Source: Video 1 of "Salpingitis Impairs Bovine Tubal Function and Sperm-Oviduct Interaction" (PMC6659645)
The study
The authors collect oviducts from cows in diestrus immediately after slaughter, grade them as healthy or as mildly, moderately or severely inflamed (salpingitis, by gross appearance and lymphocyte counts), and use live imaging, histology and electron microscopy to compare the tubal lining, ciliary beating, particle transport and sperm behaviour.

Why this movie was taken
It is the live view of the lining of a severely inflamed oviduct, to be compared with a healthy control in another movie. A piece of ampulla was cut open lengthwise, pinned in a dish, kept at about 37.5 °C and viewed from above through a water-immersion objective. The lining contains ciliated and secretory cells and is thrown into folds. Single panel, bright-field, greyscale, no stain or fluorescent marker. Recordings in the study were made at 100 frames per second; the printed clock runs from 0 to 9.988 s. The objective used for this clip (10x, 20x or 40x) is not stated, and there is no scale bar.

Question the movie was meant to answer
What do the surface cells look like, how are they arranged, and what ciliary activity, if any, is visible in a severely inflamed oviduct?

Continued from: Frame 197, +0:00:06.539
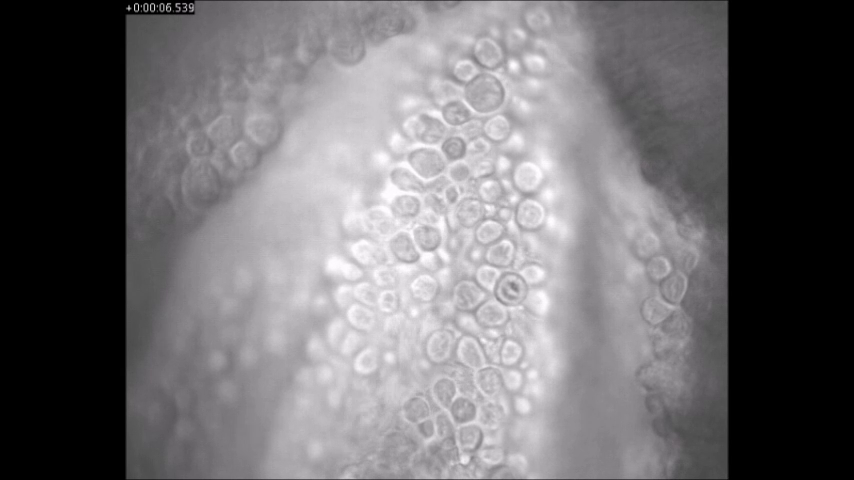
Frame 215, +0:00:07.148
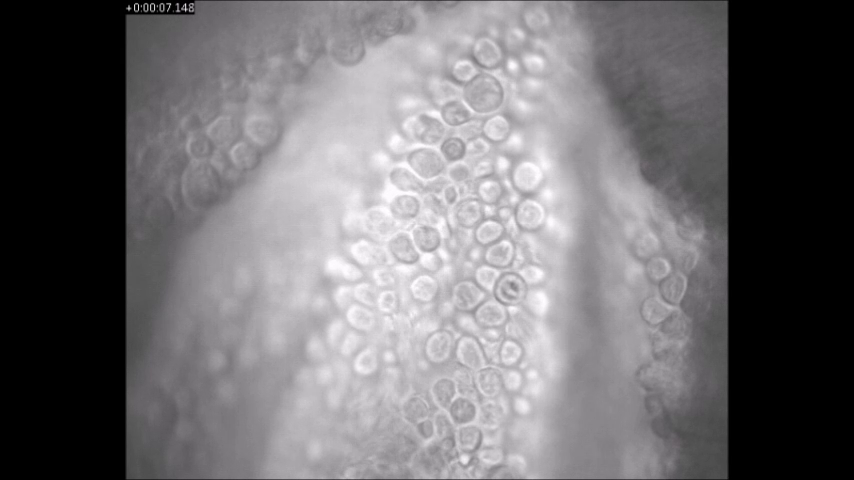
Local beating persists in the recesses without spreading to the bulging cells. Below the ringed cell, a rounded, granular surface appears and fades several times over about 0.5 s, then gives way to long oblique streaks. This again fits cilia sweeping over a sunken apex, although tethered mucus could look similar.

In the wide recess, bright granules next to the squarish cell are present again and end as short streaks reaching away from it, while that cell stays put. Their return to the same spot favours anchored ciliary tips over mucus washed away. Between the pear-shaped cell and the polygonal cluster, the granular weave softens into a smoother surface. The sites show no shared rhythm.

The swollen cells keep their contacts, and the ringed cell's slit changes only in contrast. The round cell beside the squarish one becomes crisper while some other cells blur slightly, so the lining is probably tilting through focus rather than that cell newly swelling. No body moves through the groove, so the interval adds no evidence of transport.

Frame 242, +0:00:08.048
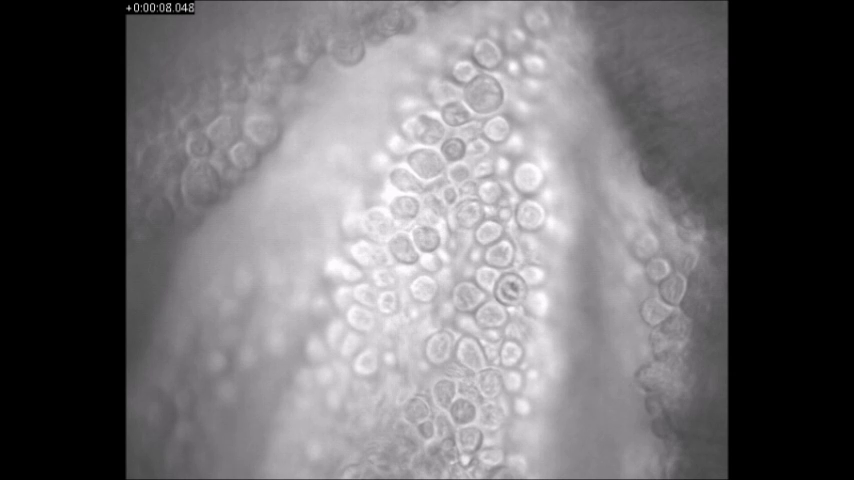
Surviving motile sites keep beating in place, and the wide recess shows it best. Its bright granules beside the squarish cell fade and return as a dense row, then give way to a smoother surface with fine lines. At about eight flashes a second in these views, several cycles fit into the interval, and repeated return to one spot favours anchored ciliary tips, though tethered mucus remains possible. Between the pear-shaped cell and the polygonal cluster, the smoother surface regains oblique streaks, and short streaks come and go beside the wedge-shaped cell. The site below the ringed cell passes from streaks through smoother and granular states.

The tangled, dark texture flanking the polygonal cluster keeps its overall density while its fine strands rearrange from view to view and neighbouring cell borders stay sharp. It therefore behaves as another motile patch, perhaps a dense stand of cilia or mucus they shake, rather than debris drifting away.

The swollen cells remain attached and passive, and the ringed cell's slit varies only in contrast. No wave links the sites, and no body can be tracked along the groove, so local activity still cannot be equated with transport.

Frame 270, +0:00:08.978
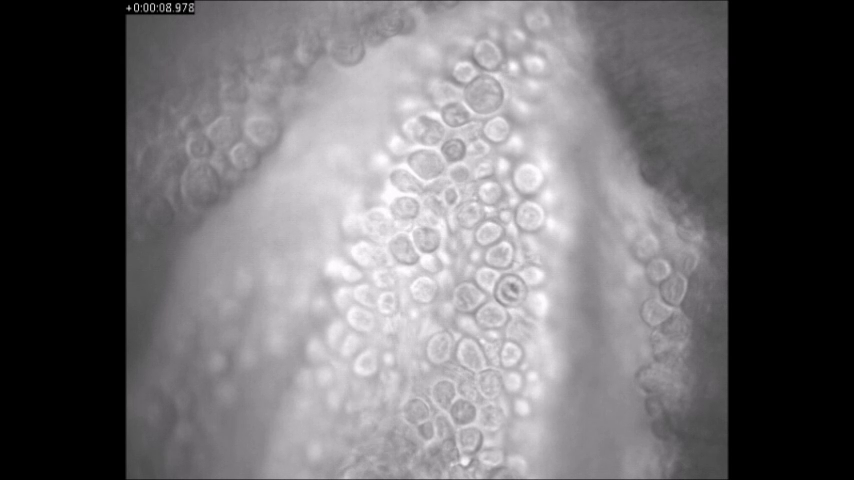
Motile recesses remain active along the crest, and the site below the ringed cell again shows clear change. Fine oblique streaks, scattered granules and a smooth rounded outline replace one another there within one to three views, many times in the interval, and oblique streaks fill the space at the end. Cilia sweeping over a sunken apex fit this best; no single strand lasts long enough to suggest a fixed mucus thread.

Farther along the crest, beside the small dark cell, fine lines and a rounded outline also exchange from view to view while the dark cell's rim holds still. This site has been flickering since early in the recording, so it is another standing motile patch rather than a new one. Granules return beneath the squarish cell after a streaky phase, consistent with anchored tips there, while the gap beyond the pear-shaped cell shifts from streaks to curved outlines.

The bulging cells stay attached and passive. No wave joins the patches and no suspended body can be tracked, so local motility persists but transport is still unproven.

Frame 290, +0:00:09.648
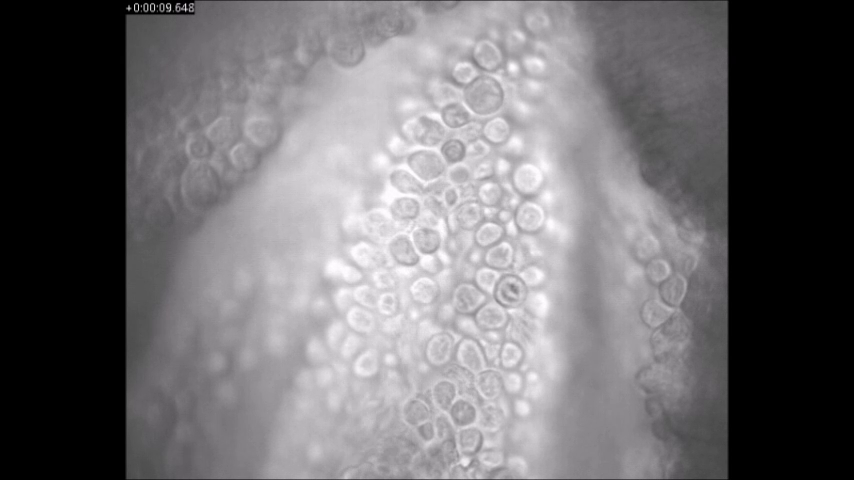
Surviving cilia still appear to beat in the recesses, and the site below the ringed cell gives its clearest sign of a ciliary tuft. Several fine, separate oblique lines splay out beside the neighbouring oval cell, dissolve into a smoother, faintly granular surface and form again several times in 0.67 s, the last brush standing at the end. Such a brush of similar strands, repeatedly rebuilt in one place, fits many cilia on one recessed cell better than a single mucus thread, although stretched mucus could still form parallel lines.

Between the pear-shaped cell and the polygonal cluster, curved lines shift and end as a granular, rounded outline, probably a sunken apex or ciliary tips coming into focus. Granules beneath the squarish cell brighten briefly, then fade.

The bulging cells stay attached and passive, and the ringed cell's slit holds its place. With no visible wave and no body to follow in the groove, the evidence still supports patchy motility within a disrupted lining, while its contribution to transport remains unknown.

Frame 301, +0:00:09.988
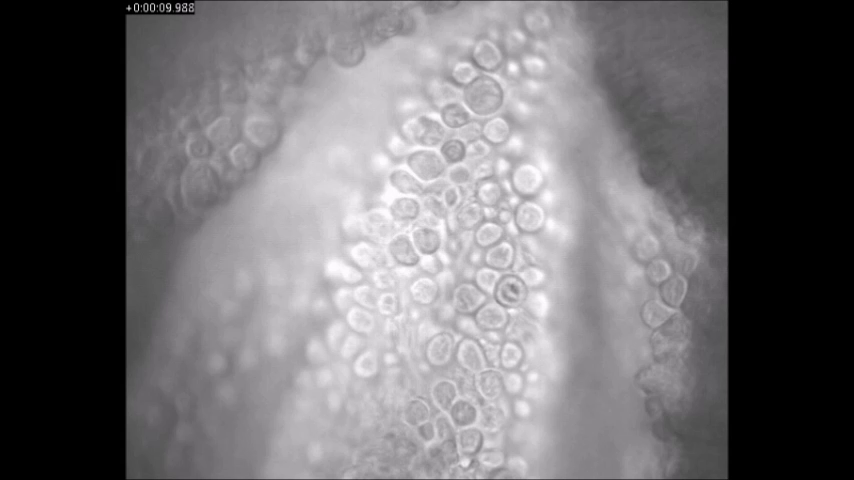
Surviving ciliated cells probably go on beating in the recesses to the end of the recording. Below the ringed cell, the splayed brush blurs within about 0.07 s, and oblique lines re-form and fade there several times afterwards, which favours moving cilia over a stretched mucus strand. In the wide recess, a smooth surface gives way to fine lines running along the fold, with granules showing briefly beneath the squarish cell. Between the pear-shaped cell and the polygonal cluster, the rounded outline breaks into dark streaks and then fades to a smoother surface, perhaps as cilia leave focus.

The bulging cells stay attached and passive, and the ringed cell's slit holds its place, as expected of an inclusion. Over ten seconds, this lining shows swollen, unevenly packed cells with patchy motility between them. The patches flicker as strongly at the end as at the start, and many repeat at their own apparent rate, so no beat common to the fold is seen. The single body carried off the crest and along the groove shows that fluid moved, but not that cilia drove it; true beat frequency, stroke direction and the cause of the damage remain unresolved.

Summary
The bovine ampulla normally moves fluid with ciliated cells packed among secretory cells. In this severely inflamed piece, that arrangement is disrupted: from 0 s, swollen, rounded cells of unequal size bulge from the folds, some pressed into polygons and others standing apart. They stay attached and show no motile fringe; only a slow sway of about a tenth of a cell width moves the whole lining.

Fine streaks, granules and rounded outlines replace one another from view to view in fixed recesses between these cells, at steady strength for ten seconds, and more weakly along both neighbouring folds. Many patches repeat regularly, each at its own apparent rate: about 8 per second for the granules in the wide recess, 11 beside the pear-shaped cell, 13–14 in a strip beside the oval cell. Regular, site-specific rhythm makes cilia on sunken cells much the likeliest cause; mucus could still be shaken by them.

A blurred loose body lies above the crest beside the ringed cell at 0 s. It glides obliquely off the crest, enters the groove near 1.5 s, sinks through focus near 2.4 s and leaves near 2.8 s, moving at up to about three cell widths per second and slowing to about one. Fluid therefore moved, but convection was not excluded. No coordinated wave was visible.

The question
The movie answers much of this. Cell form and arrangement are clear in every frame, including 0, 4.768 and 9.988 s: rounded, bulging cells of very unequal size, unevenly packed, with gaps and no continuous ciliary carpet. Ciliary activity survives in patches, best seen around 4.5–5.0 s in the wide recess and 9.0–9.99 s below the ringed cell, between passive cells. The patches differ in rate, so they do not beat as one sheet. True frequency and stroke direction cannot be read, because this file shows thirty views per second and beats above fifteen per second appear slowed; mouse oviductal cilia beat at about 20–27 (PMC3651731).

In the study's healthy clip, smaller cells are tightly packed and flicker covers about 38% of the field, against 13% here by the same measure. Focus and field differ, so the ratio is only a guide. The study's caption describes loss of tight junctions and cilia; this clip shows separated cells and sparse motility, but not the junctions. Protruding cells also occur in healthy mid-diestrus bovine ampulla (PMC7536416), so bulging alone is not proof of disease.

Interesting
The ringed cell keeps a slit-like body for ten seconds. It could be a vacuole or an engulfed cell, or the whole could be a leukocyte. Its persistence is certain, its identity is not. Membrane and nuclear dyes, CD45 staining and electron microscopy of the same cell would test this.

Motile sites lie in recesses beside swollen neighbours and have different rhythms. Bulging cells may shield cilia from the lumen and weaken their coupling through fluid. The location and the lack of a shared apparent rhythm are fairly secure, the cause a guess; neighbouring patches in the healthy clip also differ in apparent rate. Cilia staining with frequency and phase maps from the original 100-per-second recordings would test it.

The loose body crosses motile patches and swollen cells without sticking, floating above them, and slows as it sinks between the folds. If cells are about 10 µm wide, it moved roughly 10–30 µm per second. In the study's bead movies, beads in the severely inflamed ampulla moved at about 60% of the healthy speed, if both share one magnification. Weak transport is thus plausible here, but one track without a scale cannot show it. Calibrated beads at several heights, before and after stopping cilia, would separate ciliary flow from convection.

